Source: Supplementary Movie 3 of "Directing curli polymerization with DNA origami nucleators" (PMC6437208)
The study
The authors attach CsgB, the minor curli subunit of Escherichia coli, through its His tag to chosen vertices of triangular DNA origami (designed edge 120 nm, height 1.5 nm). They add purified monomers of CsgA, the major subunit, which can assemble into amyloid fibrils, and follow assembly in vitro. No cells are present.

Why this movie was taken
To follow single fibrils in real time near CsgB-decorated origami. It is in situ high-speed atomic force microscopy in liquid, tapping mode, on mica, with 2.0 µM CsgA in 1×TAE, 12.5 mM Mg2+, pH 8.0. There is one panel and no fluorescent marker; colour represents surface height, presumably brighter for higher (no colour key). The triangles are the origami; CsgB is not marked separately, and which vertices carry it is not stated. About 6 s per frame, 7 min in total; printed frame numbers run from 40 to 110. Scale bar 100 nm. The stated field is 350 nm, but the printed bar suggests somewhat more.

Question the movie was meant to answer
How do CsgA structures change over time, and how do their positions and any changes in length relate to the origami triangles?

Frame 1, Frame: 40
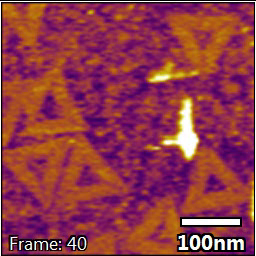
In *E. coli*, CsgB on the outer membrane nucleates CsgA secreted by the cell. The incoming CsgA folds into a β-rich form and stacks end to end into curli amyloid, which helps hold biofilms together. Here DNA origami stands in for the cell surface: His-tagged CsgB is anchored at chosen vertices, and 2 µM CsgA is free in solution. CsgA can also nucleate without CsgB, only more slowly in other studies, so a fibril near a triangle is not by itself proof of templating. The test is whether fibrils start at or stay attached to vertices, and which ends then lengthen.

Assembly is already under way in this frame, so the nucleation of these structures is not seen. Flat triangles lie on the mica, and two elongated structures, presumably CsgA, stand higher than the DNA. The thinner one, about 85 nm long with a short side branch, ends close to a vertex of the upper triangle. The thicker one, about 100 nm long, has a bulky base beside the apex of the lower triangle and a thin side projection; it is probably a bundle or aggregate of several fibrils. Most other vertices carry no fibril. The low speckle on the mica may be adsorbed CsgA, but monomers cannot be identified here.

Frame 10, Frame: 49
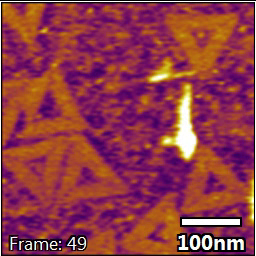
The thicker CsgA structure has lengthened at the end away from the lower triangle, from about 100 to about 122 nm, while its bulky base stayed beside the apex. Nearly all of this came as one burst: the tip held still until frame 44, stood roughly 20 nm further on in the very next scan, then almost stopped again. Bursts interspersed with pauses are known for single CsgA fibrils in other AFM work [PMC12345136]. If each folded subunit, with five repeats of about 0.48 nm [PMC10192328], adds about 2.4 nm, this is around eight subunits for a single filament, added in one scan interval of about 6 s. A gain this abrupt could also be docking of a ready-made oligomer, or a loose filament end settling onto the mica.

Growth at the far end, with the base in place, fits a fibril held by CsgB at the vertex, but adhesion to mica could also fix the base. The fibril near the upper triangle kept its length, so free CsgA did not extend every end. The piece lying beyond the side projection dims but still shows as a faint spot in most scans, so it is probably a separate adsorbed CsgA oligomer or a weakly held end.

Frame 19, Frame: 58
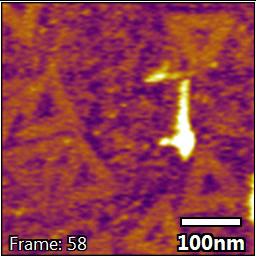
The thicker CsgA structure has added a second, smaller step and then paused again. Its far end stood still until frame 51, advanced about 8 nm by frame 52, roughly three subunits for a single filament, and kept that gain through every later scan. The base stayed beside the lower triangle's apex, so the gain was again at the free end. Growth in separate steps with stationary intervals between them continues the stop-and-go pattern of the first burst.

That end now nearly touches the upper fibril, which may physically block further CsgA docking, although an ordinary pause would look the same at this stage. The last stretch of the shaft is also blunter and more even in width, as if the newest segment had filled in or settled onto the mica.

The upper fibril and the short side projection kept their lengths, and no new fibril appeared at the other vertices. A compact spot, perhaps a CsgA oligomer, shows on and off beside the upper triangle's flank near its tip from about frame 50, without elongating. The triangles blur together, which probably reflects poorer imaging rather than loss of DNA.

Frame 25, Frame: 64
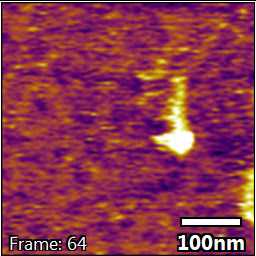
CsgA growth at the far end pauses and then closes the last gap to the upper fibril. From frame 58 to 62 the thicker structure kept its length within measurement error, extending a pause that began after frame 52 and lasted about a minute. In frame 63 its far end stands about 8 nm further on and touches the upper fibril, while the base stays beside the lower triangle's apex. This looks like another small step, about three subunits for a single filament, rather than steady growth. It is seen in only one well-tracked scan here, so its permanence cannot yet be judged. The near-contact at frame 58 was therefore probably a pause just short of the fibril, not a complete block. No fibril appeared at the bare vertices.

In frame 64 the thick shaft looks frayed, the upper fibril broken and the triangles gone, all at once. This is most likely the AFM tip losing stable tracking, since CsgA amyloid is very stable and the base and far end are still in place. It is not evidence of disassembly or DNA loss, and the side projection's apparent lengthening cannot be taken as growth.

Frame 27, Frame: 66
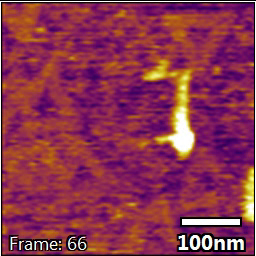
The CsgA assembly survived intact, which supports reading the frame 64 breakup as lost tip tracking: within about 12 s the shaft is again one continuous column, the upper fibril has regained its body and side branch, and the outline of the upper triangle faintly returns. Reassembling separate amyloid pieces into the same layout this quickly would be very unlikely. The side projection is thin again, so its broadening was not growth.

The thick structure's far end lies against the upper fibril, within a few nanometres of where it stood in the last clear scan before tracking failed. The small step into contact was therefore real and has held, but there is no convincing sign that the shaft has crossed to the fibril's other side. Contact with the upper fibril may now limit further addition at this end. The two fibrils look joined, but height alone cannot separate bonding from contact.

A faint spot is still present beyond the side projection, consistent with a weakly held or separate piece of CsgA.

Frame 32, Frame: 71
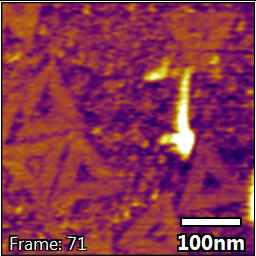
CsgA elongation remains paused over these roughly 30 s. The thick structure's far end stays at the upper fibril, within the few nanometres of scatter between scans, while its base stays put and the upper fibril keeps its length. The small step that brought the two into contact was therefore not followed by a new burst.

The origami triangles reappear with crisp edges and central holes, so the DNA was intact throughout. They also make the geometry clearer: the thick structure spans from beside the lower triangle's apex to the upper fibril where it meets the tip of the upper triangle. Since its extension was seen only toward the upper triangle, this probably reflects a fibril arriving at that vertex from elsewhere, though CsgB may or may not be there. Its junction with the upper fibril stays low and faint, so bonding remains unproven.

The side projection is again broad and blunt, so its thinness at frame 66 was probably poor tracking. A small spot persists just beyond it, either its outer piece or an adsorbed CsgA oligomer. Another spot shows again beside the upper triangle's flank, still without forming a fibril.

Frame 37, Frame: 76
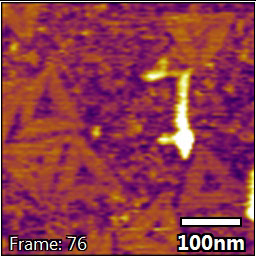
The CsgA assembly is still paused. Over about 30 s the thick structure's far end stayed within a few nanometres of its earlier position, the base stayed beside the lower triangle's apex, and the upper fibril did not visibly lengthen. Free CsgA should still be in solution, so these ends are probably inactive or obstructed rather than starved, although the monomer concentration is not measured here.

The upper fibril now runs as one continuous, low, thin strand to the thick structure's far end, at the upper triangle's tip. This stretch lay there at the start, so it is probably a thinner part of the same fibril, now better resolved, rather than new growth. The strand makes contact more convincing, but not bonding.

The side projection is thin again while the triangles stay clear, so poor tracking alone does not explain its changing width; a loosely held, mobile end is possible. The spot beyond it is no longer distinct, which suggests weakly adsorbed material. A compact spot beside a left-hand triangle's vertex may be a CsgA oligomer, but no fibril has emerged from it.

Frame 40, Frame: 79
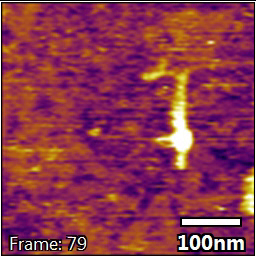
CsgA growth has resumed, but at the end opposite the earlier burst. The thick structure extends from its bulky base past the lower triangle's apex, gaining about 17 nm in 18 s. That is roughly seven subunits if a single filament is growing. The bulk and the far end stay within a few nanometres, so the column has not slid. The gain was stepwise and began while the triangles were still crisp. Poor tracking in frame 79 therefore cannot explain all of it, though the last few nanometres are less certain.

The new segment is narrower than the bulk, as expected if one or a few filaments emerge from the aggregate. An oligomer docking there, or a hidden filament end settling onto the mica, remains possible. Continued addition would mean CsgA is still available and the far end's pause is local. This corrects the earlier picture of a base capped by vertex CsgB: the end near the triangle can extend too, although CsgB could still hold the bulk sideways.

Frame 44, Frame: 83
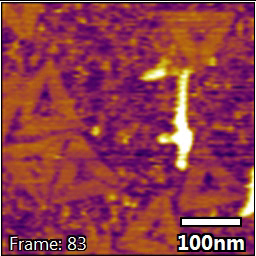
The CsgA extension at the triangle-side end has stopped after its burst but has not been lost. Over about 24 s its tip stayed within a few nanometres of its frame 79 position, even as the triangles became crisp again. The last few nanometres doubted earlier were therefore probably real, and the segment is firmly held on the surface. This end now shows the same burst and pause as the opposite one, which also held still, so both ends can gain material but neither grows steadily. That suits intermittent CsgA addition, though it does not exclude docking of an oligomer.

The clear origami outlines show the new segment on the mica beside the lower triangle's flank, so it apparently extended without following the DNA. The rounded knob on its tip comes and goes, as does the side projection's blunt end, so neither counts as growth; mobile ends or changing tip contact could explain both. The compact spot beside the left-hand triangle persists without elongating, so it is not acting as a productive nucleus here.

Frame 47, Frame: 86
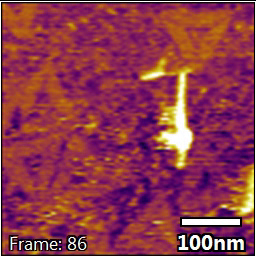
CsgA growth stays paused at both ends over these 18 s. The tip of the newer segment and the far end at the upper triangle each held within a few nanometres, and the upper fibril kept its length and side branch. The new segment has now survived several more scans, so it is firmly held. It looks slimmer without its knob, but its length is unchanged, which again suggests the knob was not added CsgA.

Short, ragged streaks appear beside the mid-shaft and the bulk, starting faintly at frame 84 and strongest at 86. Loose filaments flicking under the probe could cause them, but the tall structure at the field's edge streaks on the same side while the triangles blur, so poor tip tracking more probably explains most of it. They are not evidence of new branches. The compact spot by the left-hand triangle is smeared too, so its loss or growth cannot be judged.

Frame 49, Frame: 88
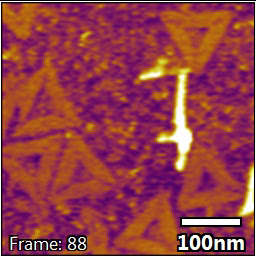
CsgA growth is still paused over these 12 s. The triangle-side tip lies about 4 to 5 nm beyond its frame 86 position, two subunits at most and within the usual scatter, while the bulk and the far end at the upper triangle stay put. The newer segment stands taller and its knob is back, but this feature has come and gone before, so thickening by added filaments is not established.

The ragged streaks vanished by frame 87 as the triangles sharpened, leaving the single side projection at its earlier length. This supports poor tip tracking over new branches. The compact spot beside the left-hand triangle's vertex also survived without elongating, so it still behaves like an adsorbed oligomer rather than a productive nucleus.

A faint stub now shows beyond the upper fibril's outer end, and a short curved object, perhaps an adsorbed CsgA oligomer, lies on bare mica away from the triangles. Each appears clearly in only one scan, so neither yet counts as growth or nucleation.

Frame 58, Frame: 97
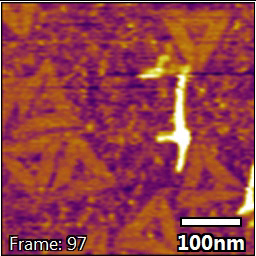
CsgA elongation has slowed to a creep over these roughly 54 s. The triangle-side tip advanced by about 4 nm, one or two subunits for a single filament, through small gains spread over many scans. Each gain is within the scatter between scans, but the trend is steadier than chance and was absent at this end before its first burst. At roughly 0.07 nm per second it is more than ten times slower than that burst, so this end is probably not fully inactive. Gradual filling-in of a low tip could contribute. The far end has shown no clear step for over three minutes, since it met the upper fibril, and is probably inactive or obstructed.

The newer segment has become an even rod joined smoothly to the bulk, without a neck or knob, and has looked this way since frame 92. Its filaments may have packed down or gained CsgA along their sides, although probe contact could also even out its width.

The stub beyond the upper fibril and the curved object on bare mica were both gone by frame 90, so neither was lasting growth or nucleation; the curved object was probably weakly adsorbed. The compact spot beside the left-hand triangle persists without elongating. The apparent notch near the shaft's top lies on a scan-wide dark line, so it is a tracking fault rather than fibril breakage.

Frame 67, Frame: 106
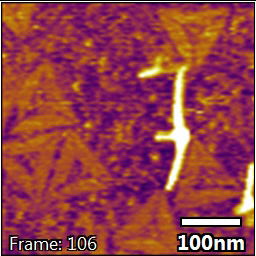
CsgA addition has restarted at the triangle-side end, in the longest extension so far. The segment below the bulk gained about 35 nm in roughly 54 s, some fifteen subunits if a single filament is growing. The bulk, the far end and the upper fibril held their places, so the column has not slid. The gain came unevenly, with jumps of about 7 nm by frame 99 and 11 nm by frame 101, near-stillness around 102 to 104, and smaller gains to 106. That fits repeated CsgA addition rather than one docking event, though several small oligomers could look similar.

The segment now leans into the bare gap, roughly parallel to the lower triangle's flank, with its tip near the apex of the bottom triangle. The DNA may restrict its path, but recruitment by vertex CsgB is not shown. The side projection appears split in frames 100, 102 and 104, but the upper fibril also appears split in frames 99 and 101, with about the same spacing and direction. A double-ended probe therefore explains this better than a resolved pair of filaments.

Low beads lie beyond the upper fibril's side branch in most of these scans and fade at frame 106. They may be a faint continuation of the branch or adsorbed oligomers.

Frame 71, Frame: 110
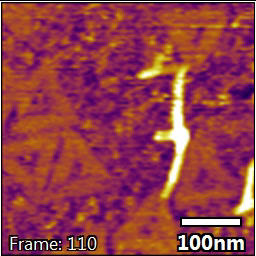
CsgA is still adding at the triangle-side end, by about 12 to 15 nm in 24 s, or roughly five or six subunits for a single filament. The average pace is similar to the previous interval, but the tip hardly moved until frame 108, then gained most of the length by 109. The bulk and far end stayed put, so this is extension, not sliding. The newest stretch is thinner and lower, perhaps one leading filament, and its tip now meets the apex of the bottom triangle. The fibril has thus arrived at this vertex after growing from elsewhere, so the contact does not show nucleation by CsgB there. Whether the vertex holds or stops the end cannot be told yet.

The upper fibril's side branch looks longer from frame 108 onward, roughly 40 instead of 20 nm, toward the upper triangle's flank. Low beads already lay along this stretch in most scans before frame 106, so better resolution of the same material, or oligomers coming and going, is more likely than new growth. The serrated upper shaft is probably poor tip tracking, since the triangles blur too.

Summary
CsgA subunits stack into curli amyloid. In *E. coli*, CsgB starts this at the cell surface; here it sits on chosen origami vertices. At the start (frame 40), two CsgA structures already lay near vertices, so their nucleation was missed. The thicker one, probably a bundle or aggregate, grew from about 100 to 220 nm in 7 min, in bursts separated by pauses. The end facing the upper triangle gained roughly 20 nm within one scan at about 0.5 min (frames 44 to 45), then steps of about 8 nm at 1.2 min (frame 52) and 2.3 min (frame 63). This gave some 40 nm in all, and the end stopped where the upper fibril meets that triangle's tip. The opposite end gained about 17 nm at 3.6 to 3.9 min (frames 76 to 79), crept only a few nanometres for nearly two minutes, then gained about 50 nm between 5.7 and 7 min (frames 97 to 110). The bulk stayed beside the lower triangle's apex, so the structure extended rather than slid. The upper fibril's main axis did not lengthen. Blurred intervals were tracking losses, as both origami and CsgA reappeared intact.

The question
The movie answers it partly. Elongation is clear: compare frames 40, 64, 79, 88 and 110. The spatial relation is also clear. The bulk lies beside the lower triangle's apex, one end reached the upper fibril at the upper triangle's tip, and the other reached the bottom triangle's apex by frame 110, after crossing bare mica. Both contacts came after growth from elsewhere. This fits the authors' label for the movie, a typical "arrival mode" of elongation, as opposed to "departure" from a vertex. The contacts do not show nucleation there. Most other visible vertices stayed bare. Templating by CsgB fits the bulk's position but is not shown, because initiation happened before frame 40, CsgB is not visible, mica could hold the bulk, and no undecorated origami is present for comparison.

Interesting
First, both ends of the thick structure lengthened, but at different times. In other AFM work single CsgA fibrils grow much faster at one end than the other, with bursts and pauses [PMC12345136]; a related curli protein has poles growing at 4.5 and 0.8 nm/s [PMC10192328]. Here the far end's one large step was at least about 3 nm/s, and the opposite end averaged 0.5 to 1 nm/s while active. A fast and a slow pole, or oppositely oriented filaments in a bundle, could explain this. I am confident of the growth at both ends, but not of its cause. Seeding isolated single fibrils and tracking both ends at several CsgA concentrations would test it.

Second, both ends stopped after arriving near a vertex. The authors' wider-field Supplementary Movie 5 shows the same structure for longer: the lower end stays at the bottom triangle's apex from about frame 112 to 168, over 5 min, while other fibrils appear elsewhere, including on bare mica. Lack of assembly-competent CsgA is therefore unlikely to explain the stop. Capture by vertex CsgB would fit, but so would simple collision with the DNA, which the authors say they cannot rule out. At the upper end, the upper fibril is also in the way. I am confident of the stop and have low confidence in its cause. Counting stops at decorated and undecorated vertices would test it.

Third, the newer segment was narrow and low at frame 79, but taller by frame 88 and an even rod from about frame 92; at frame 110 its newest stretch was again low. A leading filament may be joined later by others. My confidence is low to moderate, because tracking changes apparent height. Calibrated height profiles with the tip checked would test it.

